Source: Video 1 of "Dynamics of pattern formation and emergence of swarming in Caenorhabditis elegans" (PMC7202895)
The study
The authors put thousands of C. elegans together on agar plates with bacterial food, film them, and test how oxygen, bacteria and population density affect their collective behaviour, using experiments and a mathematical model.

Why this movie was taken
It is part of the first, basic description of crowded worms searching for food. The animals are the laboratory reference strain N2, usually described as solitary feeders. Worms were washed, concentrated in a liquid droplet, placed on an agar plate away from a bacterial lawn (E. coli OP50; about 0.5 x 1 cm in the Methods) and left to dry and spread. The greyscale movie has one panel and no fluorescent marker. At the start, the pale outlined elongated area is probably the lawn and the round textured area at top right probably the worm droplet; neither is labelled. The framing differs between the first and last frames. The printed clock (h:min:s) runs from 00:00:00 to 04:40:00; playback is 600x, with distinct frames about 40 s apart. No scale bar.

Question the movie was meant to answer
How does a dense population of N2 worms distribute itself and move over time when a bacterial lawn is nearby?

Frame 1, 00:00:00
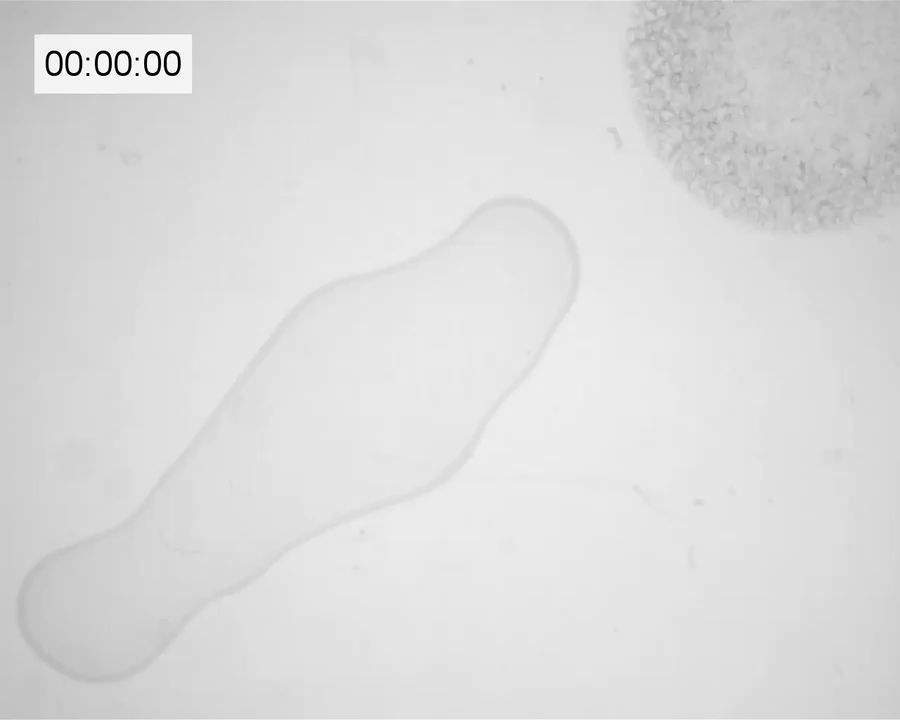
The system is a population of thousands of *C. elegans* beside a patch of their food, *E. coli* OP50. From other work, each worm crawls by undulating, follows bacterial odours and tastes with head sensory neurons such as AWA, AWC and ASE, and usually slows down once it is feeding. Worms also sense oxygen, partly through URX neurons, and dense bacteria and crowded animals both lower it by respiring. N2 carries a highly active form of the neuropeptide receptor NPR-1, which dampens oxygen responses and clumping, hence its reputation as a solitary feeder. The experiment asks whether that holds when very many animals compete for a small lawn that they can sense, occupy and eat.

For now the worms and the food are still apart. The probable droplet holds a packed, textured mass of animals, densest in a broad band along its margin and sparser inside; surface tension probably still confines them, and drying flow or the worms' own swimming may have crowded the edge. The probable lawn is smooth inside, with no obvious worms, and its continuous darker border fits the thicker bacterial growth typical of lawn edges. It therefore looks uneaten, and its nearer end lies a short crawl across bare agar from the worms. A single frame cannot show whether they have begun to move toward it.

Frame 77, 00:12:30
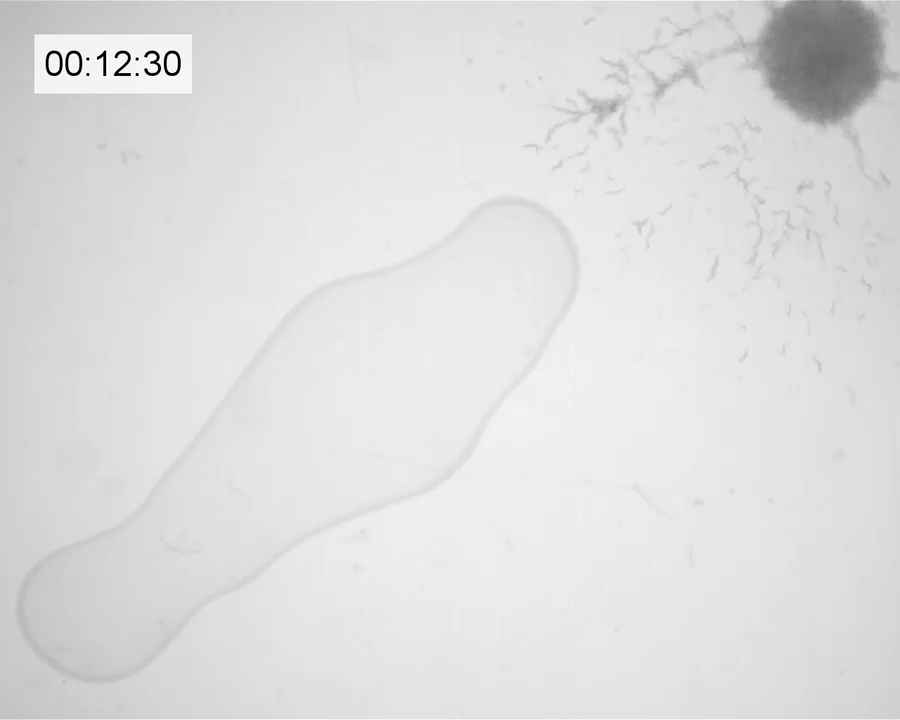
The droplet is drying, and the worms are passing from confined swimmers to crawlers. Over the first eight minutes they leave the marginal band and fill the sparse centre. This inward shift argues against my earlier idea that an outward drying flow crowded the edge. Within about two more minutes the mass contracts sharply, shedding ragged fingers of animals, then rounds into a compact dark clump. A collapse this fast and smooth-edged is probably capillary, with the last liquid drawing the worms together, so it is weak evidence that N2 is choosing to aggregate.

Worms that escape the clump now crawl singly over the agar in sinuous postures, while others stay joined in branched streams, perhaps held by shared water films. The leaders have come within a few body lengths of the lawn's near end, but none is clearly on it. Others fan out past it, so chemotaxis to bacterial cues is plausible but not separable from simple dispersal, especially as the clump's far side is largely out of view.

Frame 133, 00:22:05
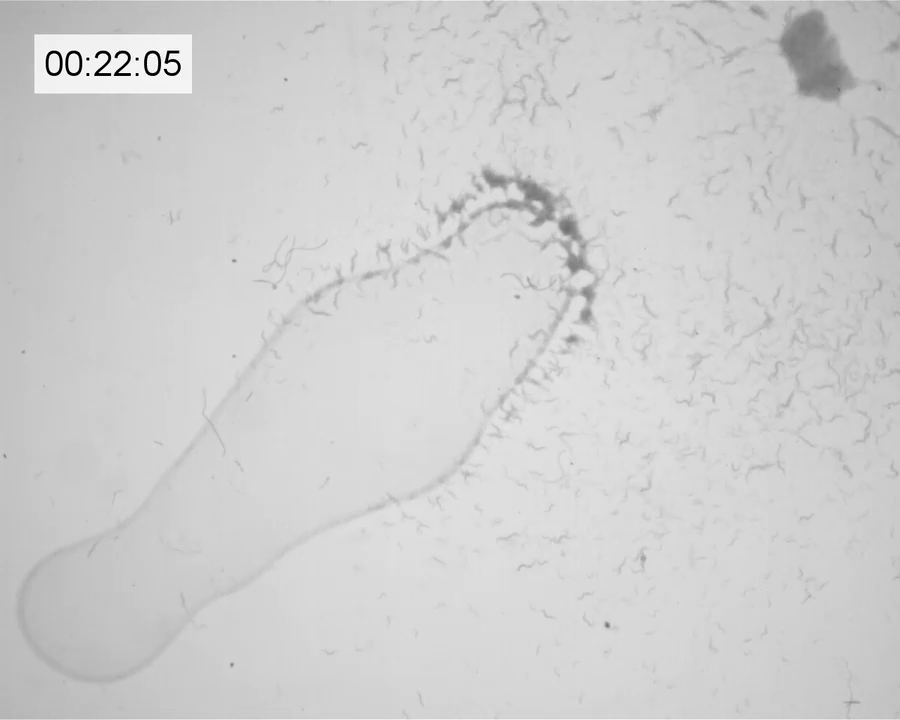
The worms are turning from dispersers into feeders, and they stop where the food begins. The clump empties through radial streams, hollows out by about 17:30 and is a small remnant by 22:05, which fits animals trapped by liquid better than stable social aggregation. Released worms spread across the agar, and the first reach the lawn's near end by about 13:57.

Arrivals then collect on and just outside the border. They form a thin fringe by 16:02, and from 17:30 fuse into dark knots while others line both flanks; the far end stays nearly bare. In other work, worms slow on bacteria through dopamine neurons, and recently starved worms slow further through serotonin (PMC2836364); whether these washed animals were starved is unknown. That slowing, the thick edge bacteria and queuing behind stopped animals could explain the knots, with low oxygen or shared water films as possible contributors.

Capture at the border is clear, but long-range attraction is not, since many worms still roam bare agar. The interior looks little invaded, as its fixed squiggles, appearing with a lighting change, may not be worms.

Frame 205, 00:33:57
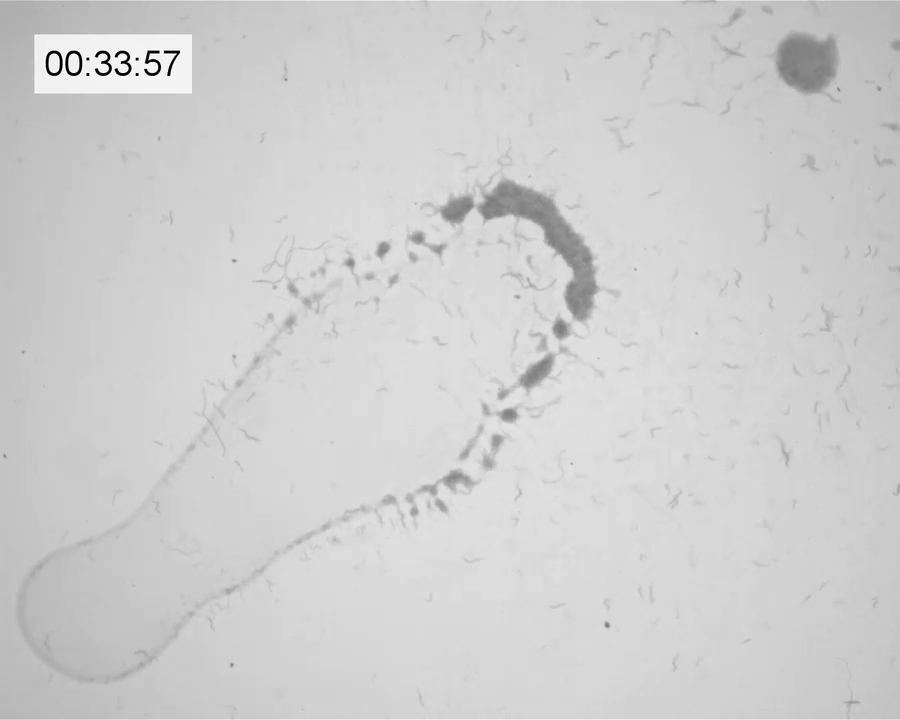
The worms are now concentrating on the food edge as a collective, and the scattered knots become one feeding mass. Roaming animals thin out markedly on the agar while the lawn border gains worms, so recruitment continues. At the near end, knots outside the border join by about 26:00, then close the gap to the animals lining it; by 32:05 they form a continuous crescent over the border. On both flanks the fringe of single worms gathers into discrete clusters, and recruitment extends toward the far end.

This coarsening suggests that worms stay longer where others are already feeding. Braking on food, physical contact and locally lowered oxygen could all contribute, so N2 can cluster when crowded despite its solitary reputation. The border's outline breaks up between clusters, probably through grazing, though the worms that traced it have also moved. The interior remains sparsely occupied.

The droplet remnant rounds up and loses about a third of its area, so it still gives up worms, liquid or both, but far more slowly than during its earlier emptying; residual liquid may hold the rest.

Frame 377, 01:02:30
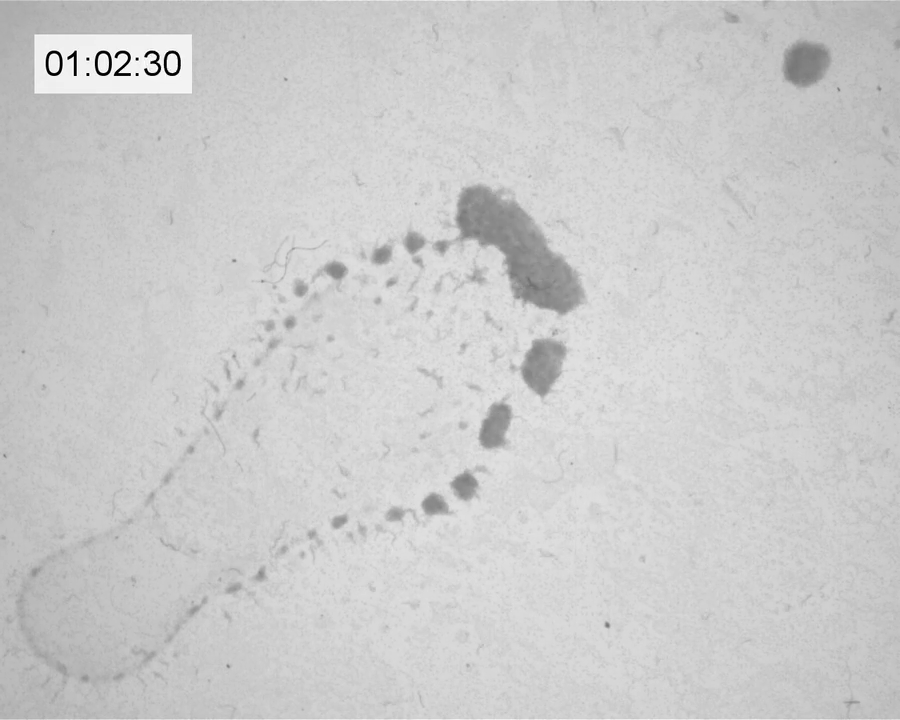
The worm clusters are coarsening, and the largest now edges onto the food. The crescent absorbs its neighbour by 38:57, then shortens, thickens and straightens into a stout bar, its middle bulging into the lawn as the outer side draws back. That outer side also turns paler than the lawn side, unlike the small flank clusters, so worms begin to pack more densely toward the food. On one flank, adjacent knots fuse by about 48:32 and the elongated products round up. Such rounding would follow if worms turn back on reaching a cluster's edge, as reported for aggregating strains, although sparser N2 did not reverse more among neighbours (PMC6522220); here contact or shared water films could do the same. The inward shift may mean the mass is following food as it grazes down its rear, but local depletion is not directly visible.

Single worms also spread through the near half of the interior, so the border no longer holds everyone, while small knots appear around the far end. Roamers on bare agar become scarce. The droplet remnant keeps shrinking, so it is still losing worms, liquid or both.

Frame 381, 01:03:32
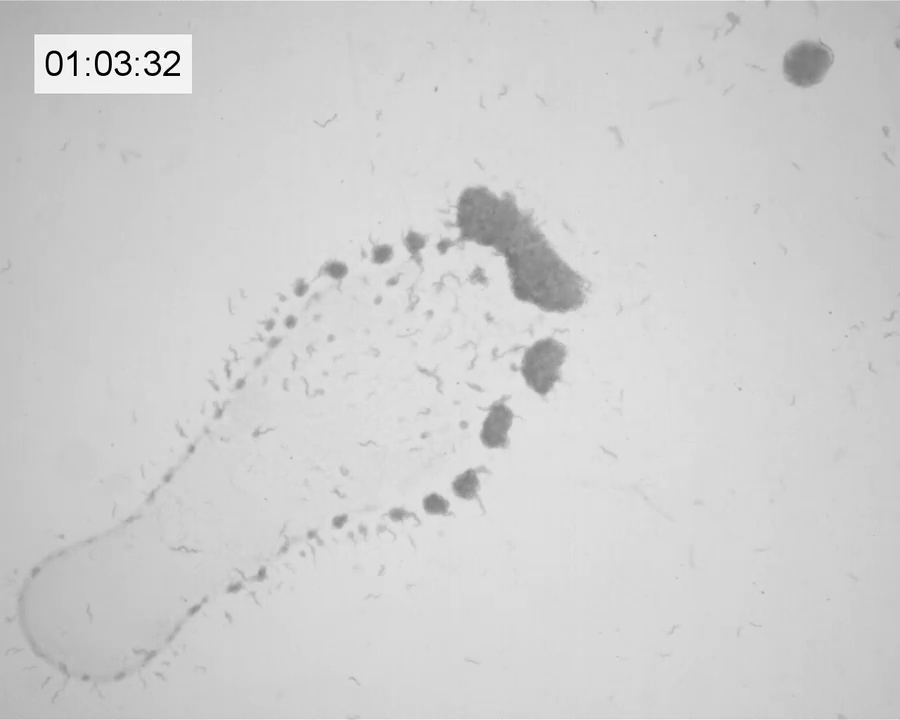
The clusters hold their places while the worms around them keep moving, so each aggregate looks like a stable site where animals linger. Over this minute the bar and the knots along both flanks neither merge nor shift, and their outlines change only in detail. Worms project from many clusters, and those projections change between moments, suggesting that surface animals are probing or exchanging with the agar; actual joining or leaving cannot be followed at this spacing. Some worms inside the lawn stay almost in place, consistent with slow feeding, while others change position.

A speckled haze has cleared abruptly, with a fibre and specks vanishing too, perhaps because the lid was wiped or removed. The clear view confirms that roamers really have thinned: about 25 single worms can be counted over most of the bare agar, against about 60 at 33:57. Capture by food and clusters is therefore well advanced but incomplete.

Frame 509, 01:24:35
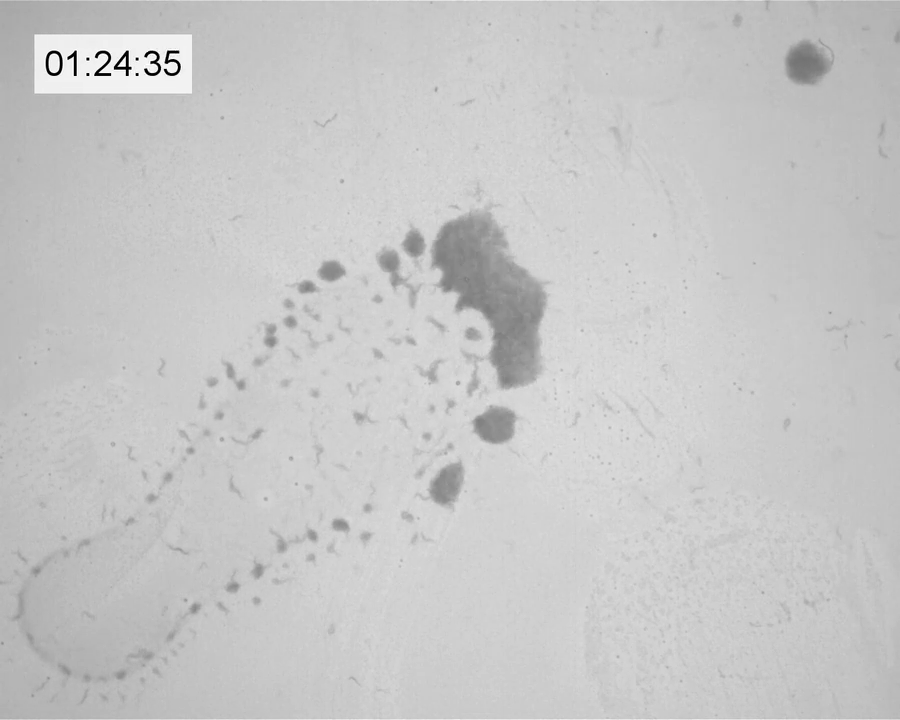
The largest worm aggregate is now creeping bodily into the lawn and absorbing its neighbours, so it behaves as a slow-moving feeding collective. Its outer side draws back from the original border as its inner side advances, while the far lawn border stays fixed, so the animals themselves are shifting. The gap to the next cluster narrows over many minutes, a bridge of worms spans it by 01:21:02, and by 01:24:35 the two form one broad, bent mass. Two smaller clusters on that flank likewise fuse between about 01:14 and 01:21. My "stable site" reading was too static, because one minute could not reveal this drift.

Probably, worms at the depleted rear leave or turn back while those meeting fresh bacteria stay, with contact or low oxygen preserving cohesion; bacterial loss itself is not resolved. The rear's persistent paleness fits this. More worms and small knots occupy the near interior, where little border remains between clusters. About as many roamers remain on bare agar as at 01:03:32, although probable condensation on the lid obscures parts of it, so recruitment from outside has slowed.

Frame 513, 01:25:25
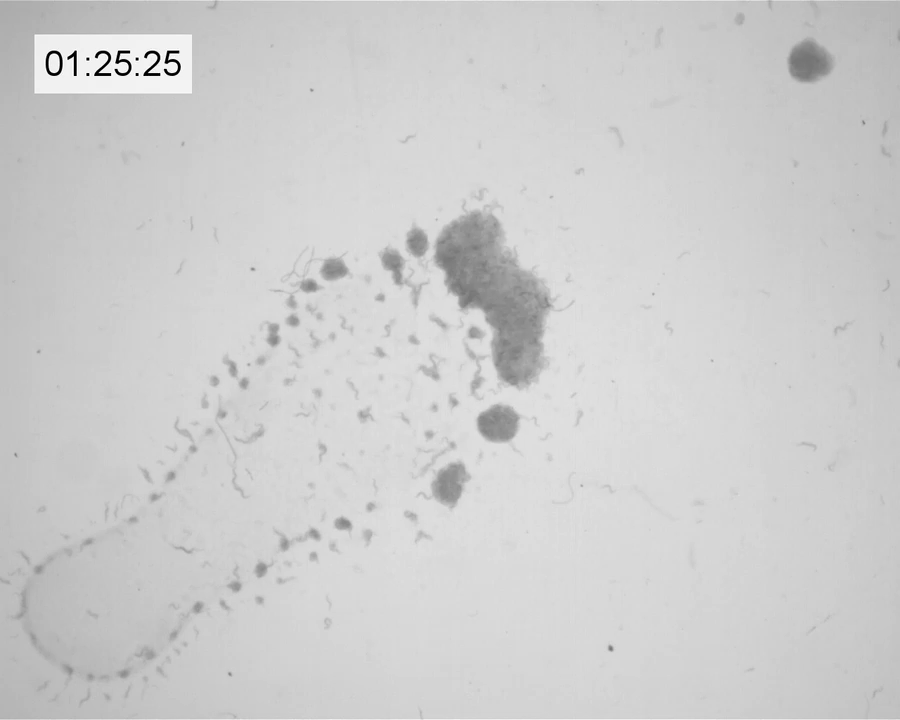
The worm aggregates keep their places and cohesion while animals at their surfaces and around them rearrange. The bent mass does not visibly advance or fuse with the next cluster, as expected for a drift that takes many minutes. Its ends and the neighbouring cluster look rounder, the next cluster along is lobed instead of tapered, and worms extend from several margins. Probably, surface animals turn, probe or exchange with the surroundings while the packed interior stays together.

The condensation has cleared abruptly, and about as many single worms lie on bare agar as were counted through it, so the clearing reveals no burst of dispersal. If the lid was handled, airflow or vibration could also have aroused surface worms, but this one step cannot show that. Several long, thin curves beside a flank cluster and within the lawn return in this same step with the shapes and places they had before 01:03; they are probably fibres on the lid, not worms or worm tracks.

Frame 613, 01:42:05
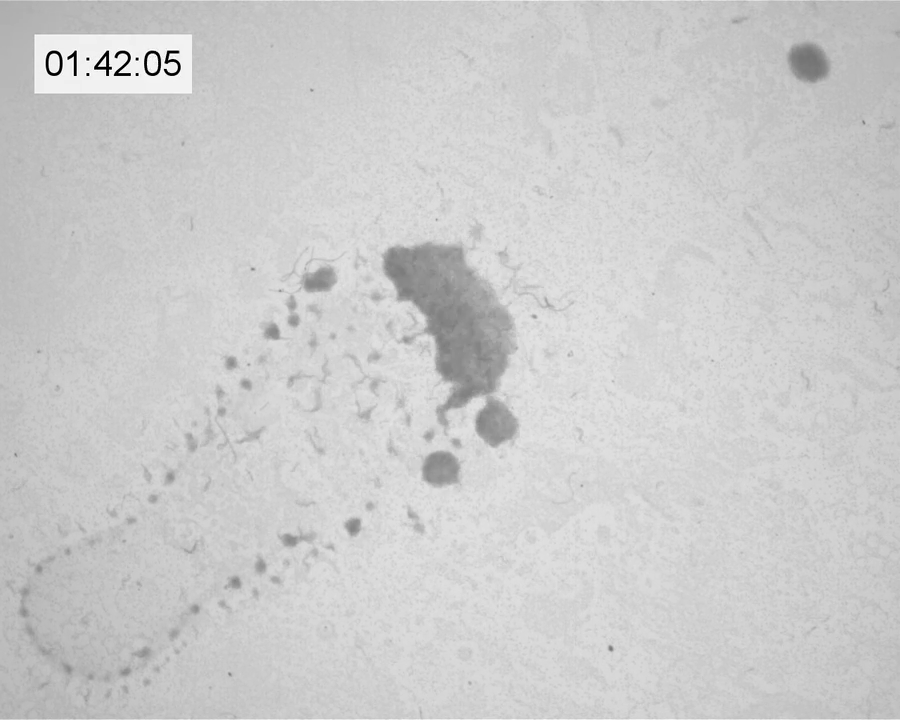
The largest worm aggregate keeps advancing into the lawn as a cohesive feeding front and grows by taking in its neighbours. Its outer side retreats past fixed marks on the agar. Two flank knots join its leading end in turn: the nearest by about 01:31, the next stretching into contact by 01:33:32 and blending in by 01:38:57. At the other end, streams of worms reach forward and the gap to the next cluster nearly closes, while that cluster barely moves. Farther along the flank, two small knots also fuse.

The mass drifts far more slowly than a worm crawls, suggesting a small bias in many reversals and stops rather than joint marching. Its retreating side stays paler than its lawn side, as if worms pack less tightly there. Few stragglers remain on vacated ground, so worms at the rear probably turn back in more often than they leave; food depletion, contact and low oxygen remain unseparated causes. Returning haze makes roamers hard to count.

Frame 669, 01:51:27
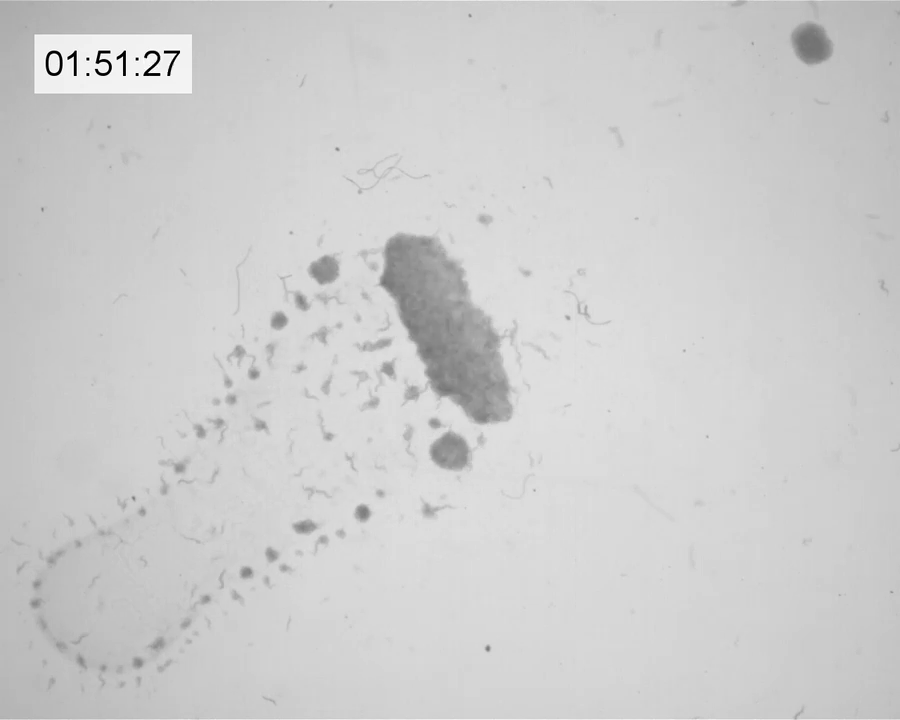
The largest worm aggregate absorbs the next cluster and reshapes from a bent mass into a nearly straight feeding front across the lawn. A narrow bridge of worms joins the two by 01:43:32, thickens over the next minutes and is gone by about 01:50. The forked stream on the inner side is also taken in, leaving a smooth end. Contact was therefore quick, while full blending took several minutes, as expected if animals mix by many local turns and stops rather than by one directed rush.

Relative to neighbouring clusters, the middle advances on its lawn side and retreats on its outer side, while the upper tip hardly moves. Worms probably stay longer where bacteria remain and turn back at the rear. The next flank cluster remains separate, so proximity alone does not cause immediate fusion.

A clear view near the start shows only about ten single worms over most of the bare agar, roughly half as many as at 01:25:25, so slow capture of roamers has continued.

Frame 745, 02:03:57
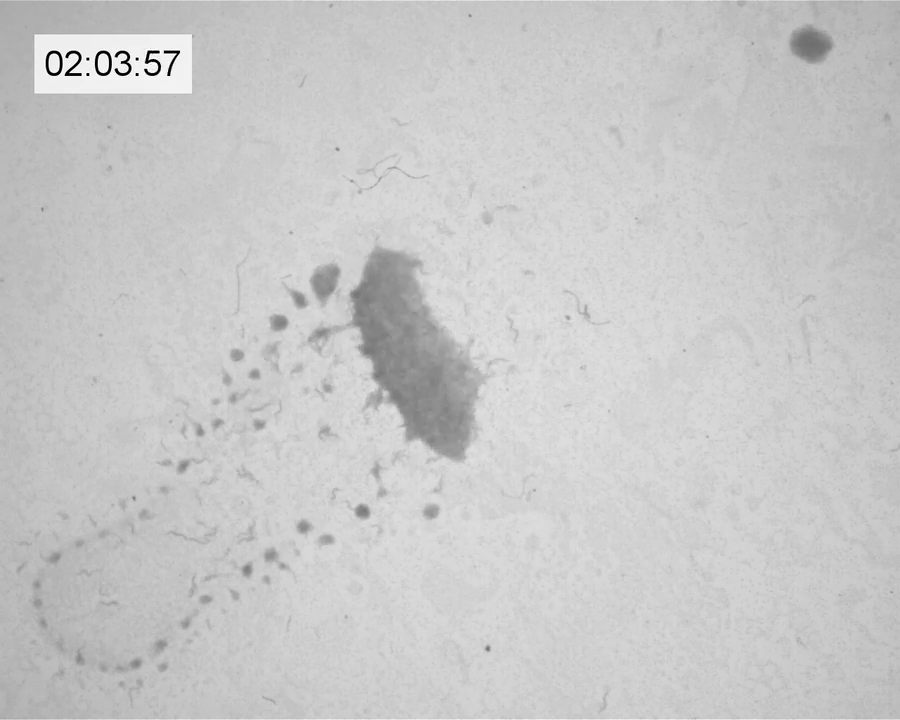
The main feeding mass takes in the next flank cluster and reaches farther across the lawn. A thin neck of worms joins them by 01:55:25 and broadens within about two minutes, while the cluster stays in place. Its outline then blends into the mass by about 02:02. The separation I noted last time was therefore only a delay, and contact through a few bridging worms seems to start fusion.

The front advances lawnward while the outer side retreats, and now the upper end shifts inward too. Branching streams of worms form ahead of it, coming and going within minutes, and many loose worms and small knots just ahead disappear as it arrives. The front thus probably recruits feeding animals in its path as well as moving onto fresh bacteria. The upper flank cluster becomes pear-shaped as the gap narrows, without fusing.

On the other flank, loose worms tighten into a round knot, so small-scale clustering continues, while the far end changes little. Returning haze again prevents counting roamers.

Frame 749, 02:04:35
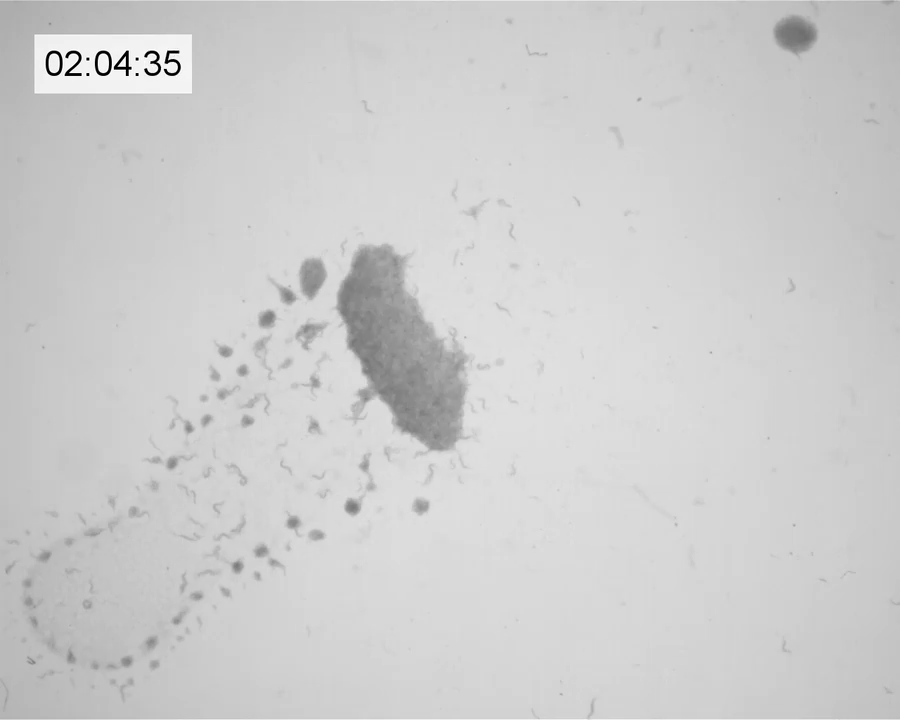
The main aggregate holds its place while worms exchange contacts along its lawn-facing side. The framing shifts, but the distance to the pear-shaped flank cluster is unchanged, so this is neither advance nor fusion. The thin stream that tied a loose tangle to the upper front has broken, leaving the tangle separate, whereas a lower branched stream stays attached. Contact therefore does not commit worms to fusion; a bridge probably lasts only if enough animals linger in it.

The haze has cleared abruptly, revealing single worms rather than a new dispersal. A dozen or so lie on ground the mass has vacated, two or three times as many as at about 01:33, so the rear loses a few animals as it goes while most stay with the group. Most loose worms and small knots occupy the lawn between the mass and the far end, where a smooth, sparsely occupied patch probably still holds bacteria, although grazing is not directly measured.

